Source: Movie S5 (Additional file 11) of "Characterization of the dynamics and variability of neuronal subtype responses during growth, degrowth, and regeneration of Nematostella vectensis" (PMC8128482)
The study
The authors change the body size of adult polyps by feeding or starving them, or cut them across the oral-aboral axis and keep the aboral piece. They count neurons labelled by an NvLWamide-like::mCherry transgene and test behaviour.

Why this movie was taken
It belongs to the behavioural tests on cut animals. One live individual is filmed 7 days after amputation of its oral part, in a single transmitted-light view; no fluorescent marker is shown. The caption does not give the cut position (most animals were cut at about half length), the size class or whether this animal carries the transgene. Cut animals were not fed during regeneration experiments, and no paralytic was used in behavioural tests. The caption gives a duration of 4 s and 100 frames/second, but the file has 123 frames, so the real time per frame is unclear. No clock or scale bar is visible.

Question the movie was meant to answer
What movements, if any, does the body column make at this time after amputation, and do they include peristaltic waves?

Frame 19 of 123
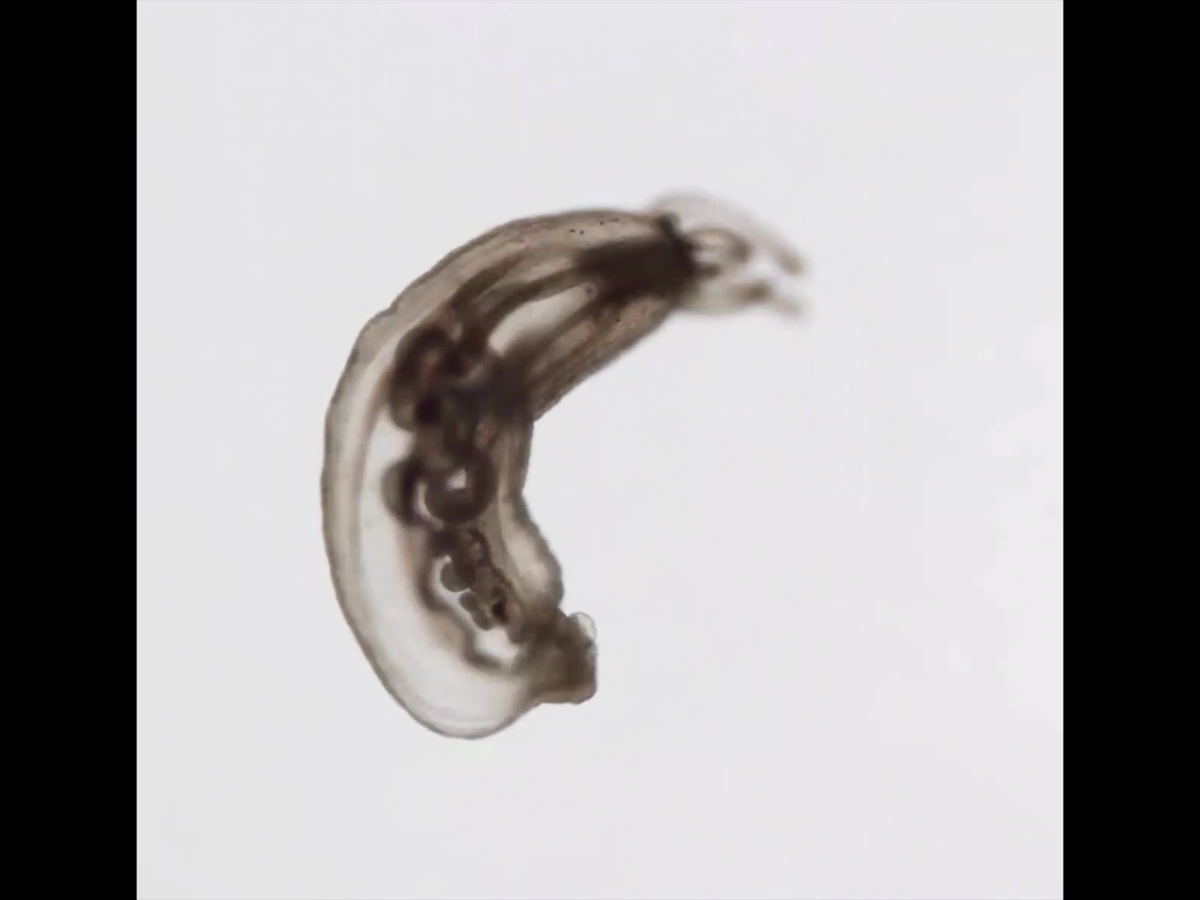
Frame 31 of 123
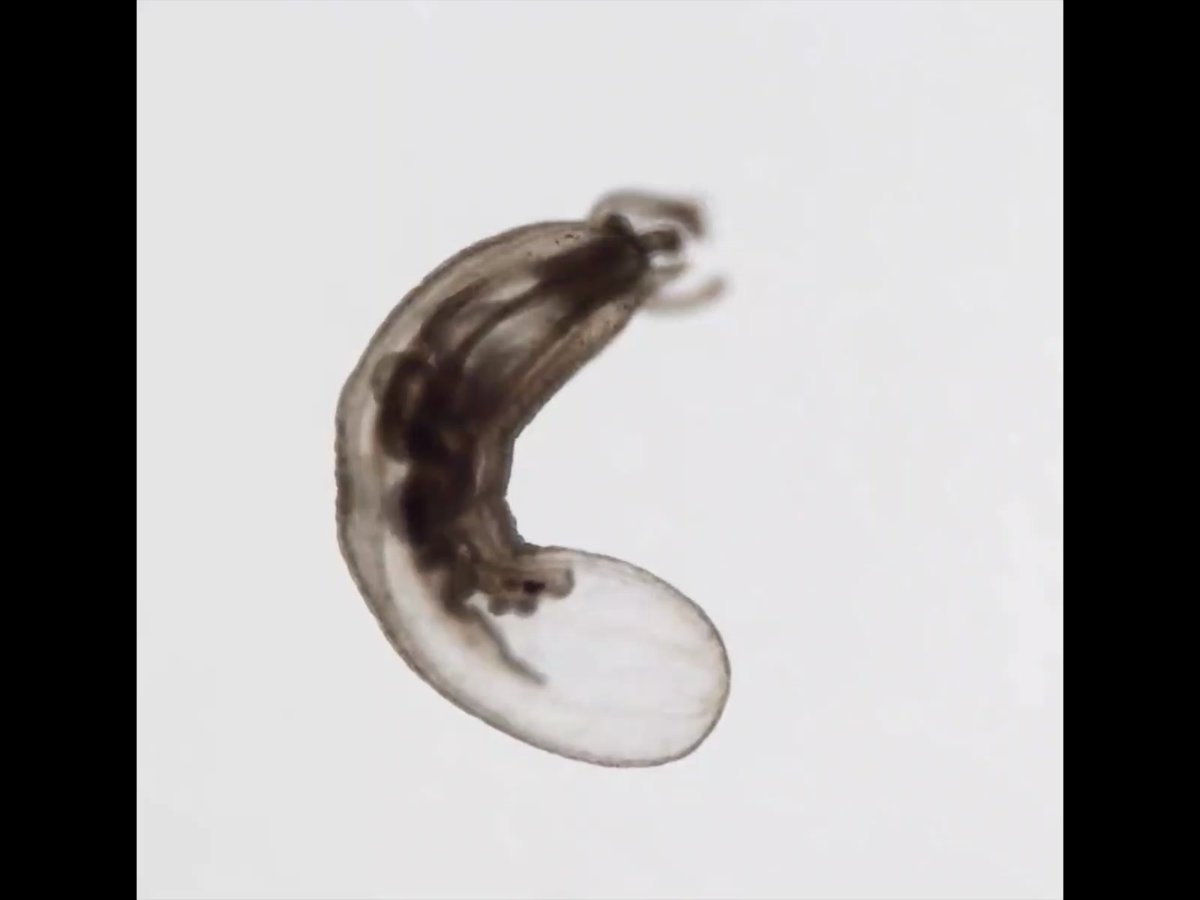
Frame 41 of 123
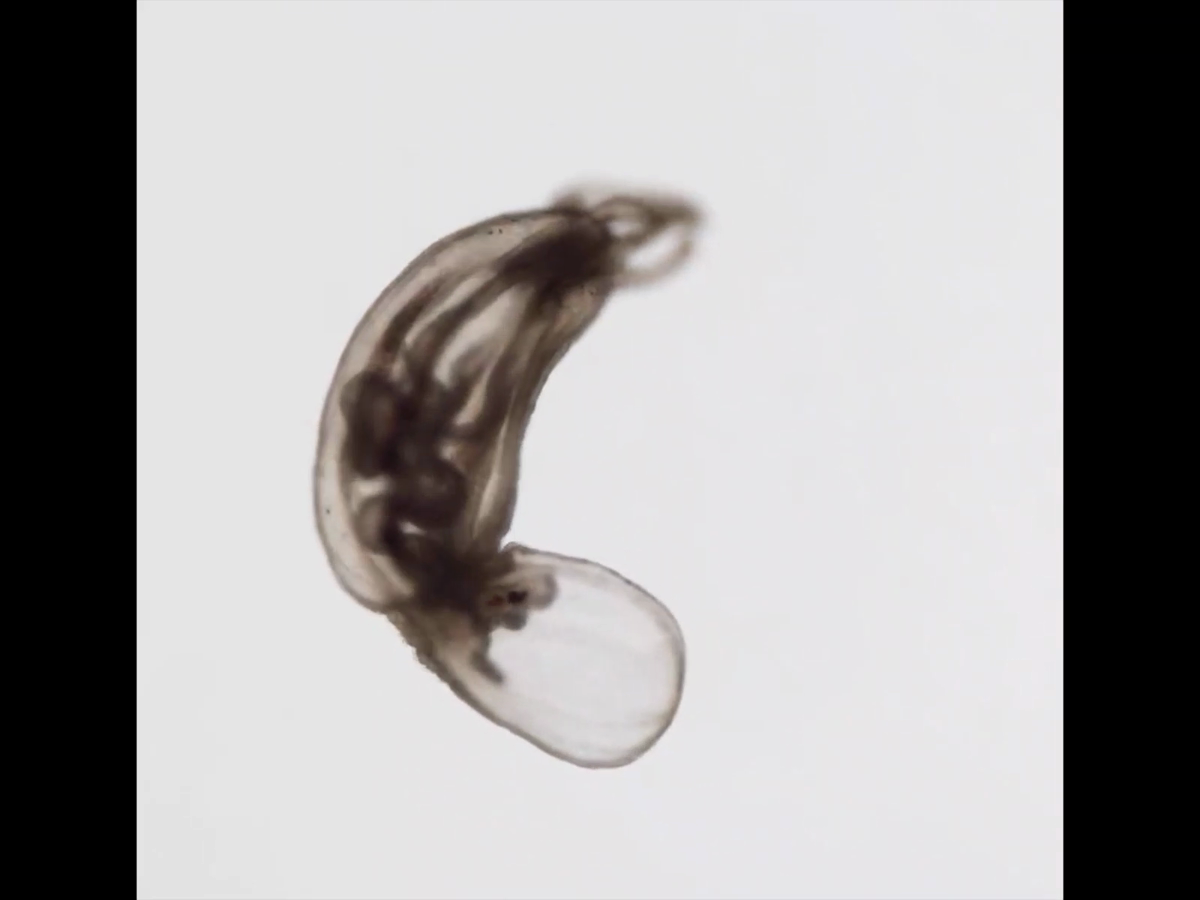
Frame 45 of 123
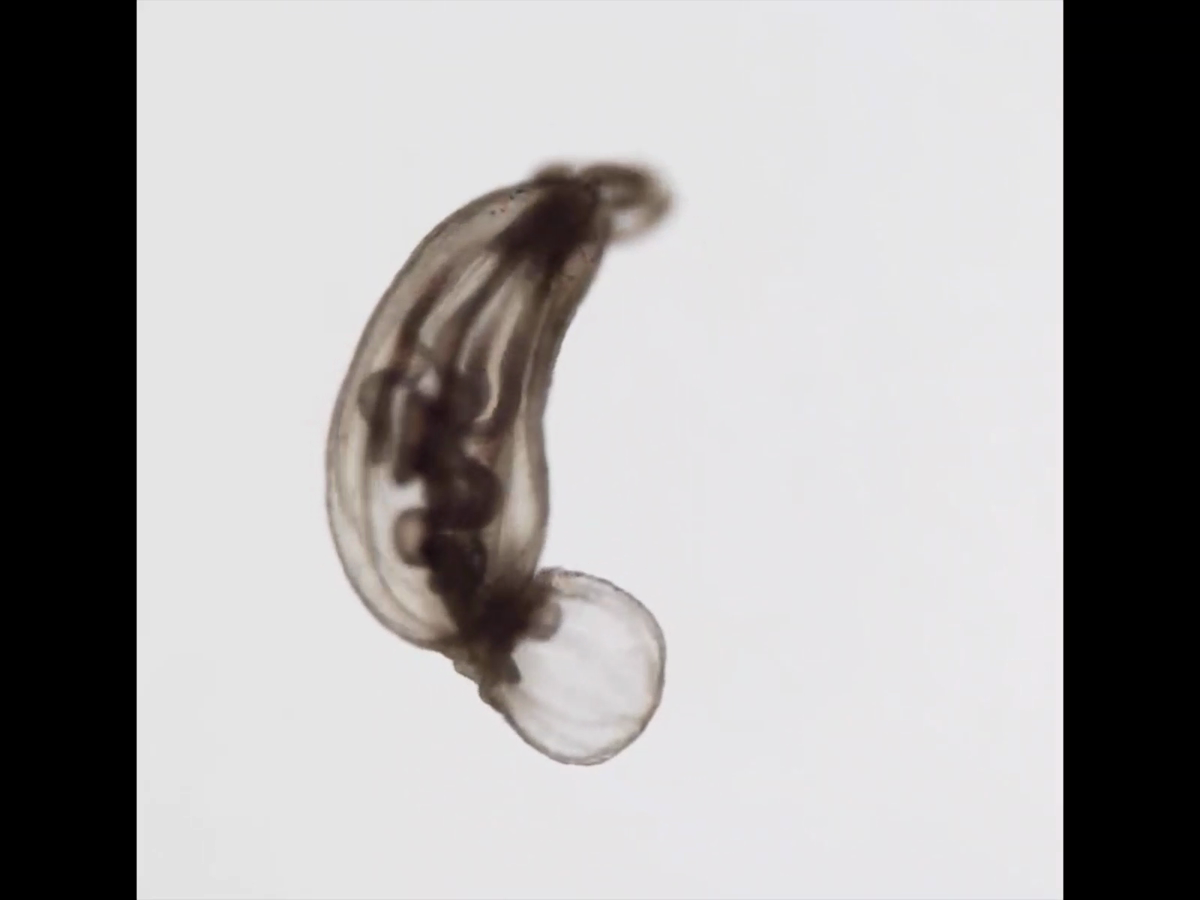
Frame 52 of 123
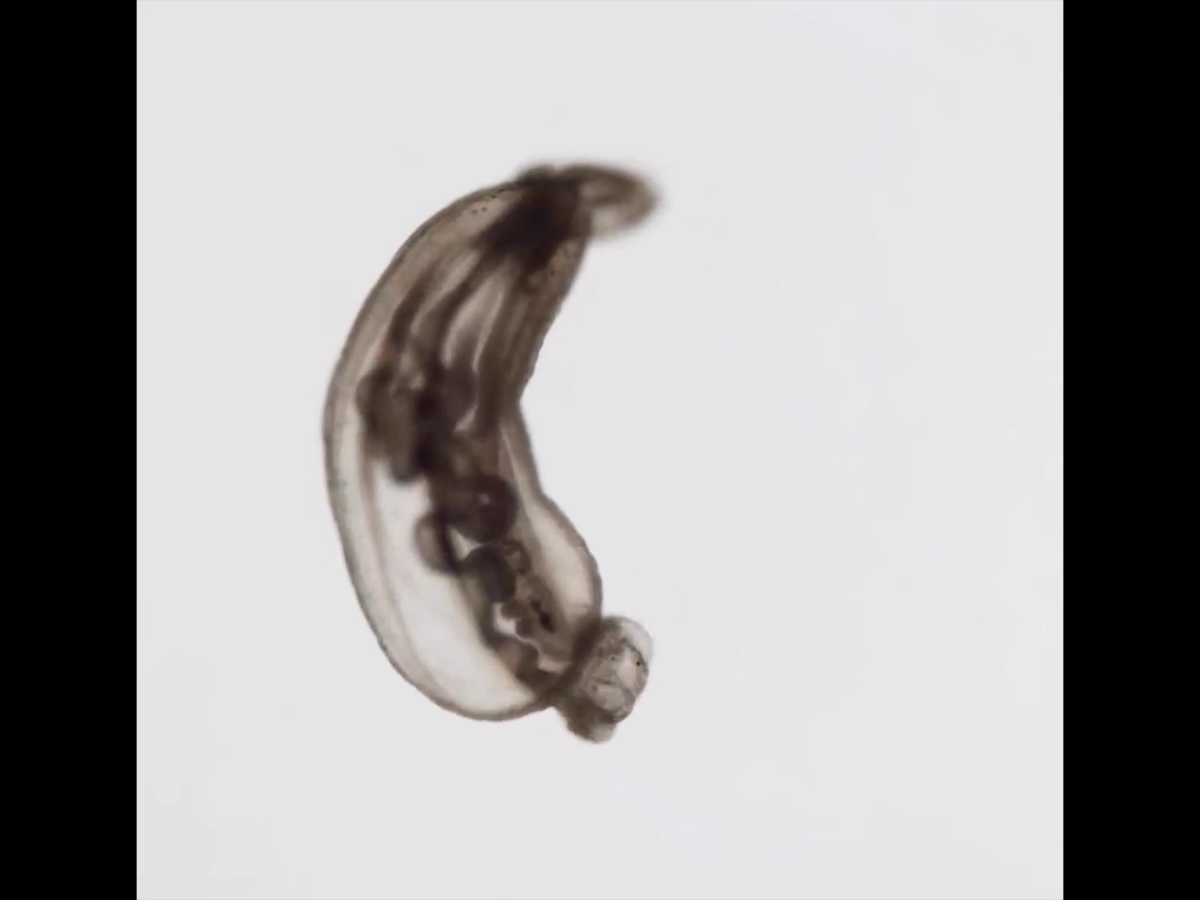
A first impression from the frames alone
Each new column contraction appears while the previous wave still holds the physa shut. Seen: the inner kink returns at mid-column by frames 18-19, 52-58 and 89-97, when the physa is still a lobed bulb or opaque stub. Two contracted zones therefore coexist, and there is almost no quiet interval in about three cycles. Inference: the next start does not wait for physa relaxation. It could come from a local pacemaker. It could also be triggered by stretch, because fluid driven orally from the emptying physa distends the column just before the next contraction. A stretch loop would make the period depend on body volume and length, which matters in a study of polyps whose size changes.

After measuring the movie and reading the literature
Column re-narrows before the tail end reopens
In this one regenerated sea anemone the middle of the body narrowed again while the tail end was still squeezed shut in 3 of 3 cycles, but a clear new squeeze before reopening was seen in only 1 of 3, and a photograph in the source paper already shows two contraction rings at once.

A peristaltic wave in Nematostella is a ring of contraction that runs from the upper column to the rounded aboral end, the physa. The first reader proposed that each new contraction starts while the previous one still holds the physa shut. Tests that would settle the cause (ligating or draining the physa, changing gut fluid, imaging muscle calcium) cannot be run on this movie.

I measured diameter along the midline in all frames. Waves pass one level at frames 5, 42, 81 and 118. The physa is shut at about frames 12-27, 50-66 and 88-104. In 3 of 3 cycles the mid-column narrows during this time, with 61-82% of the narrowing done before reopening, 21-32% of it before the physa had even shut. Fixed distances from the mouth agree.

The stronger claim, a new contraction, holds clearly in 1 of 3 cycles. In cycles 1 and 2 the swollen column returns to about 90 px and stays there; the deeper squeeze comes with reopening. Measured from the tip, cycle 2 shows no narrowing in the last frames before reopening. In cycle 3 a discrete pinch forms at frames 100-104, just before or as the stub disappears. The kink the reader saw also rises and falls with body bending.

Total projected volume is nearly constant, so the column must swell behind a wave and shrink as the physa refills. Swelling before contraction is therefore no evidence for a stretch trigger, and three similar cycles cannot separate stretch from a pacemaker. Wave number does not differ by size class in regenerates, though it falls with starvation.

The dense mid-column zone turns aboral after reopening in 2 of 3 cycles and with it in 1 of 3: at most a hint that launch depends on refilling.

Elsewhere, S4 shows a waist above a shut physa; S3 shows refilling without a distinct pinch; S1, S6 and S7 contain no finished wave. These were judged by eye.

Fig. 6c of the paper already marks two simultaneous constrictions in a 7 dpa regenerate, and an earlier study separates a local initiation pinch from its wave. What remains new is the timing in one animal. The best reading is ordinary overlapping peristalsis, with its cause untested.

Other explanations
1) Local pacemaker that ignores the physa. For: intervals 37, 39, 37; cycle 3 pinch before reopening. Against: in 2 of 3 cycles the squeeze below plateau comes with reopening. Needed and not run: ligating or draining the physa, muscle calcium. About 0.35; it could also time the best explanation, so the two are not exclusive.

2) Stretch-triggered loop. For: distension precedes narrowing in 3 of 3 cycles. Against: a wave in a closed tube leaves swelling behind it anyway, so order is no evidence; peak diameters are nearly equal (103-105 px), so the next interval cannot be tested against them; the paper finds no difference in wave number between size classes of regenerates (p = 0.35). Mixed: starved animals make fewer waves (4.6 to 3.5 and 3.8 to 2.2 per 5 min, read by eye from Fig. 3c,d), but starvation changes more than size. Needed and not run: gut-fluid injection or withdrawal. About 0.15.

3) Passive bending until the physa reopens. For: bend and kink rise together; plateaus in cycles 1 and 2 without mid-column volume loss. Against: cycle 3, where mid-column projected volume falls from 610 to 509 thousand cubic px between frames 93 and 103 (17%). About 0.3 for cycles 1-2, 0.1 for cycle 3.

4) Measurement artefact. A whole-animal jump at frames 82-83 is outside the key intervals. Five axial windows and four fixed distances from the mouth agree; two distances from the tip agree for order but weaken cycle 2. Under 0.1.

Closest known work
Nearest opened: PMC8128482 (source; passages and figures). Same animal stage and behaviour, two contractions at once in Fig. 6c. Left over: only the frame-by-frame timing, in one animal.
PMC6825365 (passages opened): Nematostella; a localized 'peristaltic initiation' pinch is separated from the wave that then moves aborally; at least one wave per minute untreated. Same two steps; the passages read do not relate initiation to the physa.
PMC7452734 (passages opened): Hydra; contraction frequency higher in low and lower in high osmolarity. Its text is mixed on body size: no major effect in abstract, but a Results sentence lists an effect. A lead for a fluid effect, in another animal.
PMC3882753 (search abstract only): nerve-cell gap junctions and spontaneous contractions in Hydra.
PMC4088927 (search abstract only): Nematostella muscle anatomy.

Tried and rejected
Automatic aboral tip chose the wrong end in stub frames, so tips were placed by hand. First segmentation script returned nothing (rerun as 7). Local minima cannot show the stub, which is the end of the body, so tip width was used. A minimum at 0.62-0.68 beside the bend was not counted as a new ring; if it were, cycles 1 and 2 would look more like a pinch (prominence up to about 7 px). Distension against next interval: too few cycles and too little variation. My first version gave a 21% volume fall in cycle 3 from misread rows; the value is 17%. Real time per frame is unknown; 4-5 waves per 5 min would imply about 1.5-2 s per frame if this animal is typical (inference).

